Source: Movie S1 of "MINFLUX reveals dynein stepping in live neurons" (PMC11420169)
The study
The authors use CRISPR/Cas9 knock-in to put a HaloTag on the N terminus of endogenous dynein heavy chain (Halo-DHC) or intermediate chain in primary rat hippocampal neurons, and track the fluorescently labelled dynein in living cells by widefield microscopy and by MINFLUX, a high-precision localization method.

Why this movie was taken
It belongs to the initial widefield recordings of the tagged protein, made before the MINFLUX tracking. One axon of a Halo-DHC neuron is shown, after six to nine days in culture. Halo-DHC is labelled with 10 nM of the dye MaP555-Halo; bright signal in the greyscale image is labelled dynein heavy chain. Single panel. The white arrow points towards the soma, which is to the right. An orange arrowhead, added by the authors near the middle of the movie, marks one particle. The printed clock runs from 00:00 to 03:23 (read as min:s), played at 10x speed; the frame interval is not stated (about 0.5 s judging from the file). Photobleaching limits such recordings. Scale bar 10 µm.

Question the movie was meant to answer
How do labelled dynein particles behave along the axon over time, and if any move, in which direction relative to the soma and in what manner?

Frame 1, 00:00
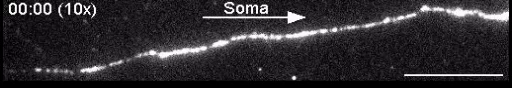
Cytoplasmic dynein is the axon's main retrograde motor, built around two heavy chains whose AAA+ ring motor domains step along microtubules toward the minus end. Axonal microtubules are known from other work to lie almost uniformly plus-end-out, so dynein joined to dynactin and a cargo adaptor should carry endosomes, autophagosomes and signalling cargo toward the soma. Dynein must itself be brought outward, by kinesin-driven transport and slow transport, so anterograde movement of labelled motor is also possible. Because the HaloTag sits on the endogenous heavy chain, the signal reports dynein near its natural abundance, whether it is walking, riding as a passenger, tethered or diffusing.

At the start, dynein fills about 50 µm of axon. Along most of the shaft the labelled motors lie so close together that they merge into an almost continuous, uneven band, and the close-up resolves no single particles within it. Farther from the soma the axon's dynein is sparser and breaks into separate puncta, each probably several dyneins on one cargo or in a cluster, though one frame cannot count them. Nor can it separate moving from stationary motors. Bleaching of this crowded population may make individual runs easier to follow.

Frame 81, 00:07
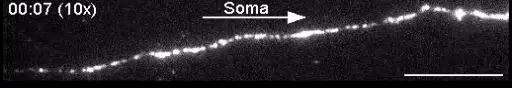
Dynein is redistributing within seconds, and the axon now seems to hold at least two populations. One stays put: the brightest accumulations, including the one near the bend closest to the soma and another in the distal half, keep their places throughout these 7 s. These motors are probably tethered, on paused cargo or pooled in slight swellings of the axon, though a pool could look still while its molecules exchange.

Between them dynein is more labile. Mid-axon, a gap of roughly half a micrometre opens by about 2 s, and small puncta then occupy it in shifting arrangements. Motors crossing in and out would explain this better than bleaching, which cannot refill a gap. One punctum may creep somaward and its neighbours away from the soma, but they are too crowded to link confidently, so no direction is established. Bleaching has probably helped separate puncta elsewhere along the shaft, as anticipated, yet no long processive run can be followed.

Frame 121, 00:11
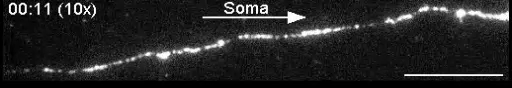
Dynein keeps exchanging around fixed pools, and mid-axon there is now a hint of motors moving toward the soma. Just distal to the large central accumulation, neighbouring puncta draw together into one compact spot by about 9 s, which then lengthens and separates into a dim distal and a brighter somaward punctum, roughly 0.9 µm apart. If the brighter one came from that spot, it advanced about 0.6 µm in 2 s, a slow pace that would suit a pausing cargo carried by dynein. Fresh arrivals in this crowded stretch could give the same pattern, so this is not yet a secure run.

Farther from the soma, a gap of about 1 µm opens, is briefly occupied, then clears again, which supports motor traffic over bleaching as the cause of such gaps. The accumulations near the bend and in the distal half still hold position, consistent with tethering or sustained pausing.

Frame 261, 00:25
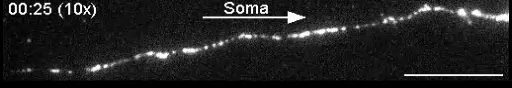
Dynein in the farthest visible part of the axon travels in both directions, while the crowded shaft only rearranges. A dim group there moves outward about 2 µm between 11 and 14 s, near 0.6 µm/s, then drifts back toward the soma over nearly the same distance by 25 s, at about 0.2 µm/s. Kinesin carrying dynein outward before dynein takes over would explain this, and kinesin-1 is known to bring dynein down the axon (PMC4893161). The group is faint and changes shape, so motors may join or leave on the way.

Just distal to the bend, a stretch of motors loosens into puncta by 14 s, condenses into a brighter pair by 19 s and reaches toward the bend pool by 21 s, yet puncta are back farther out by 23 s, so exchange fits as well as a run. Pools also differ in durability. The distal-half accumulation persists, but a bright spot mid-axon fades in place after about 19 s, so its motors probably bleached or dispersed gradually. Beside the accumulation well somaward of the bend, a little dynein sits just off the shaft at 20-25 s, perhaps at the base of a side process.

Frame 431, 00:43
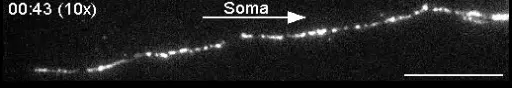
Dynein's long-lived pools are proving dispersible, and more of the motor appears outside the main shaft. Somaward of the bend, two compact accumulations hold position until about 34 s. The distal one then breaks up by 37 s, as a dim row of dynein roughly 2 µm long appears obliquely beside it, where a little dynein already lay off the shaft. By 43 s that row lies back alongside the axon as a loop. The dynein probably lies in a flexible filopodium or thin branch, whose movement would swing it in and out of focus; a crossing neurite is also possible. Dynein may have entered from the dissolving pool, but the transfer itself is not resolved.

Mid-axon, a compact cluster shifts about 0.7 µm away from the soma between 37 and 42 s, and the dim puncta just somaward of it clear over the same seconds, leaving a gap of nearly 2 µm. The clearing is too abrupt and local for bleaching. The cluster's shift widens the gap from its distal side, perhaps as kinesin pulls it outward; where the dim motors went is not resolved. The bend and distal-half pools persist, although the distal one lengthens and contracts, suggesting exchange at its edges.

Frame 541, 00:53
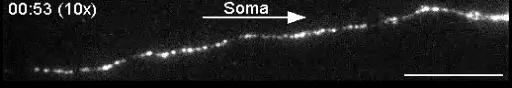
Dynein keeps turning over between its pools without giving a clear run in either direction. Between the central pools and the bend, the axon clears over about 1.6 µm by 51 s, leaving a 2 µm row of motors on the somaward side. By 53 s the row's somaward members are gone and dim dynein has appeared distal to it, so the row seems to have slid outward by 1 µm. A punctum within it stays fixed throughout, however, so the cause is more likely loss of motors at one end and arrival or brightening at the other than outward transport of the whole group.

Just distal to this stretch, two central pools hold position, though the larger elongates and dims by 53 s. A small neighbour edges toward them at 50 s, then is lost. The 2 µm mid-axon gap partly refills and thins again, so dynein is entering it without settling. The bend pool, so far the steadiest, spreads from a compact spot along the axon, implying that its dynein is only loosely held.

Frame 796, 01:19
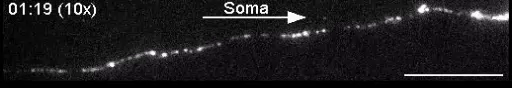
Dynein is thinning along the shaft, and one compact group shifts away from the soma. Mid-axon, a bright cluster leaves a longer accumulation between 70 and 74 s and settles about 1 µm farther from the soma, while dimmer dynein stays behind and neighbouring puncta hold still. This short outward step would suit a brief pull by kinesin, though the label does not identify the motor.

Farther out, the distal-half accumulation creeps somaward by about 0.7 µm between 50 and 75 s, roughly 0.03 µm/s, and a smaller punctum beyond it creeps faster, about 0.05 µm/s. A bright punctum about 6 µm closer to the soma does not move, so the whole axon is not drifting. This is far below the 1.76 µm/s average measured for dynein in human neurons (PMC10896695). Stalling cargoes are possible, but so is slow local stretching or sliding of the distal axon.

Distal to the bend, dynein reappears somaward of one fixed punctum by 62 s as the stretch behind it empties, which favours exchange around a stable site. The bend pool, which had spread, is compact again by 62 s, so its dynein can regather. General dimming probably includes bleaching.

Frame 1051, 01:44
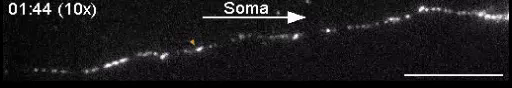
Dynein now makes its first fast, clearly traceable run, as its largest pools disperse. At about 102 s a bright punctum emerges at the somaward edge of a persistent mid-distal accumulation and, followed by the authors' marker, runs about 3 µm toward the soma in 2 s, roughly 1.5 µm/s. That is close to the 1.76 µm/s average for retrograde dynein in human neurons (PMC10896695) and would suit a cargo pulled by dynein, though the label cannot prove which motor drives it. By 104 s it reaches a small stationary cluster, which then looks brighter and stretched along the axon because the newcomer overlaps it. The accumulation it came from stays bright and in place, so either a fraction of its motors left or the cargo passed through it.

Elsewhere the change is slow. The distal-half pool, compact at 79 s, loosens into a row about 2 µm long. Nearest the soma, two accumulations join by 87 s, then break into dimmer clusters. The central pool splits by 96 s, and its brightest part ends up about 1 µm farther from the soma, through outward movement or loss of its somaward members.

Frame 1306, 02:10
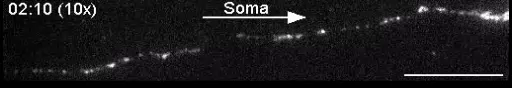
The marked dynein cargo continues toward the soma in a stop-and-go run. It pauses with the stationary cluster until about 105 s, edges about 1.3 µm onward to a second stationary punctum by 108 s, and waits there a second. It then crosses the sparse stretch, about 3 µm in just over 1 s, near 2.5 µm/s, and stops by 110 s. Since emerging at 102 s it has covered about 7 µm at an average near 0.9 µm/s. Such bursts suit dynein pulling a cargo between pauses. Each pause falls where dynein was already sitting, perhaps a local obstacle or docking site, and both stationary puncta remain after the cargo leaves, so they did not simply become the moving particle.

The marker ends at 113 s, but the bright spot stays near its stopping place, wandering less than 1 µm, until its signal drops abruptly at 126 s, through bleaching, detachment or departure. The second stationary punctum vanishes within about a second at 122-123 s and the first fades by 124 s, leaving a gap of about 4 µm. Near the distal-half pool, a dim punctum moves outward about 1.5 µm from 127 to 130 s, though crowding makes its identity less certain. The distal-half pool thins further, while dynein at the bend remains.

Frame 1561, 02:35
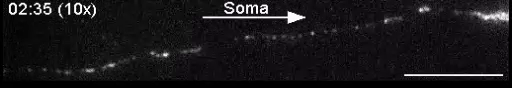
Dynein next to the central pool makes a second, much slower advance toward the soma. A small cluster at the pool's somaward edge is steady until about 134 s, brightens at its leading side by 139 s, trails dynein behind it at 143 s, then separates and lies roughly 1.3 µm closer to the soma by 155 s, with little net progress between 147 and 151 s. Averaging about 0.06 µm/s, this suits a cargo that stalls between short dynein-driven steps, though successive motors occupying neighbouring sites could mimic it. A bright punctum just ahead stays fixed until 139 s while the cluster advances, arguing against axon drift.

That stationary punctum then fades abruptly, leaving weaker dynein nearby and about 1 µm somaward; release of part of its motors or partial bleaching could explain this. The pool behind dims into a row of separate puncta. The bend pool and the accumulations nearest the soma persist, while the gap of nearly 4 µm admits only faint, passing dynein.

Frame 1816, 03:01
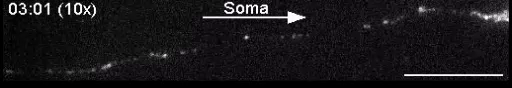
Dynein makes its most convincing outward movement so far. A compact bright group appears abruptly at about 168 s, some 3 µm somaward of the persistent distal pair, edges somaward to 169 s, then turns. It lies about 1.4 µm farther out by 170 s, waits there until 173 s, and moves on to merge with the pair by 175 s, nearly 3 µm in 6 s or about 0.5 µm/s. The same spot can be followed to the merger, so alternating brightness no longer explains it well. Dynein carried outward by kinesin, or losing a tug-of-war, would. A second punctum leaves the somaward edge of the 4 µm gap at about 177 s, reaches roughly 2 µm outward by 180 s and is not followed farther, so dynein here can reverse. One fainter trace may move somaward from the same edge between 169 and 176 s, but it crosses other puncta.

Distal to the bend, a bright punctum appears within half a second at 161 s, wanders less than 1 µm and disappears as suddenly at 171 s. Fast arrival and departure, a cluster moving through focus, or final bleaching could each contribute. A fixed punctum nearby is lost at 163 s, and the dynein-poor stretch there reaches about 5 µm, so few labelled motors are arriving. The distal pair, bend pool and accumulations nearest the soma persist.

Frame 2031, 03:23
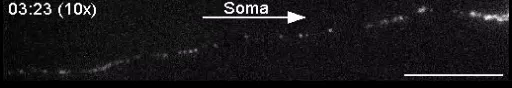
Dynein runs in both directions as the movie ends. A bright punctum at the edge of the nearly empty stretch distal to the bend holds until 196 s, then moves about 1.6 µm somaward in just over a second, near 1.4 µm/s. It slips back slightly, then advances another 0.7 µm by 203 s. This fast burst followed by slow progress suits a dynein-driven cargo and shows that the stretch is still passable. Another bright spot flashes briefly ahead of it at 197 s and is lost, so the two could be confused for a moment, but the advancing punctum can be followed through the interval.

Farther out, a dim punctum leaves the somaward edge of the 4 µm gap and moves away from the soma, about 2.5 µm between 190 and 195 s, or roughly 0.5 µm/s, blurring as it goes and then nearly stopping inside the gap. Kinesin probably carried this dynein, though the motor itself is not labelled.

The bend pool and near-soma accumulations last to the end, whereas the distal pair fades and the distal-half pool spreads. Overall, most labelled dynein here stays put or exchanges locally, while a minority makes short somaward runs and short outward ones, both broken by pauses.

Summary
Cytoplasmic dynein walks toward microtubule minus ends, which in axons means toward the soma, but it must also be delivered outward and can wait on paused cargo or at tethering sites. Here endogenous dynein fills the axon almost continuously at 00:00. By 00:25 it has resolved into lasting pools separated by labile puncta, whose gaps open and partly refill, showing local exchange. Pools near the bend and nearest the soma persist to 03:23, although they spread, regather and dim; the central and distal-half pools loosen, mainly after 01:19. Dynein also appears in a side process or crossing neurite somaward of the bend at 00:37–00:43. Against this mostly stationary background, the marked punctum covers about 7 µm toward the soma between 01:42 and 01:50 in bursts and pauses. A cluster beside the central pool creeps about 1.3 µm between 02:10 and 02:35, and a punctum advances about 2.3 µm at 03:16–03:23. Outward movements of 1–3 µm occur too, at 00:11–00:14, 01:10–01:14, 02:48–02:55 and 03:10–03:15. Signal falls by about three quarters overall, probably mostly through bleaching, with dispersal or departure contributing locally.

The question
Largely. Most labelled dynein stays in place, fluctuates or exchanges locally, and a minority moves. The best somaward evidence is the authors' marked punctum: about 3 µm at roughly 1.5 µm/s, several seconds of pauses and slow progress, then about 3 µm at roughly 2.5 µm/s, averaging near 0.9 µm/s. Its bursts fall within the 0.3–5 µm/s measured for retrograde dynein in human neurons (PMC10896695). The punctum at 03:16 gives a second fast burst, near 1.4 µm/s, and the slow cluster suggests stalling. Short outward runs, mostly at about 0.5 µm/s, are also seen, and some reverse. Movement is therefore intermittent and bidirectional, with the longest and fastest run toward the soma. No particle is followed along the whole axon. Crowding and bleaching leave some identities uncertain, one axon cannot give the mobile fraction, and the label alone cannot prove which motor powers each run.

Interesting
First, dynein outlasts bleaching best at the bend and nearest the soma, while the central axon empties (00:00 against 03:23). Retention, a larger starting pool or resupply from the soma could explain this. The difference is fairly clear, its cause is not. Bleaching one pool and measuring recovery, with a cytosolic volume marker, would separate these.

Second, the marked cargo pauses where dynein was already sitting, at two stationary puncta and again where it stops at 01:50. These may be obstacles, docked cargo or microtubule ends, though three stops of one particle could coincide by chance. Confidence is moderate to low; mapping pauses of many cargoes against stationary dynein and microtubule ends would test it.

Third, labelled dynein moves outward at least four times, once (00:11–00:25) reversing and returning. It could be a passenger on kinesin, delivered toward the axon tip, or an active motor losing a tug-of-war. The movement is fairly clear, its engine is not; imaging kinesin or cargo together with dynein, or blocking kinesin-1, would distinguish these.

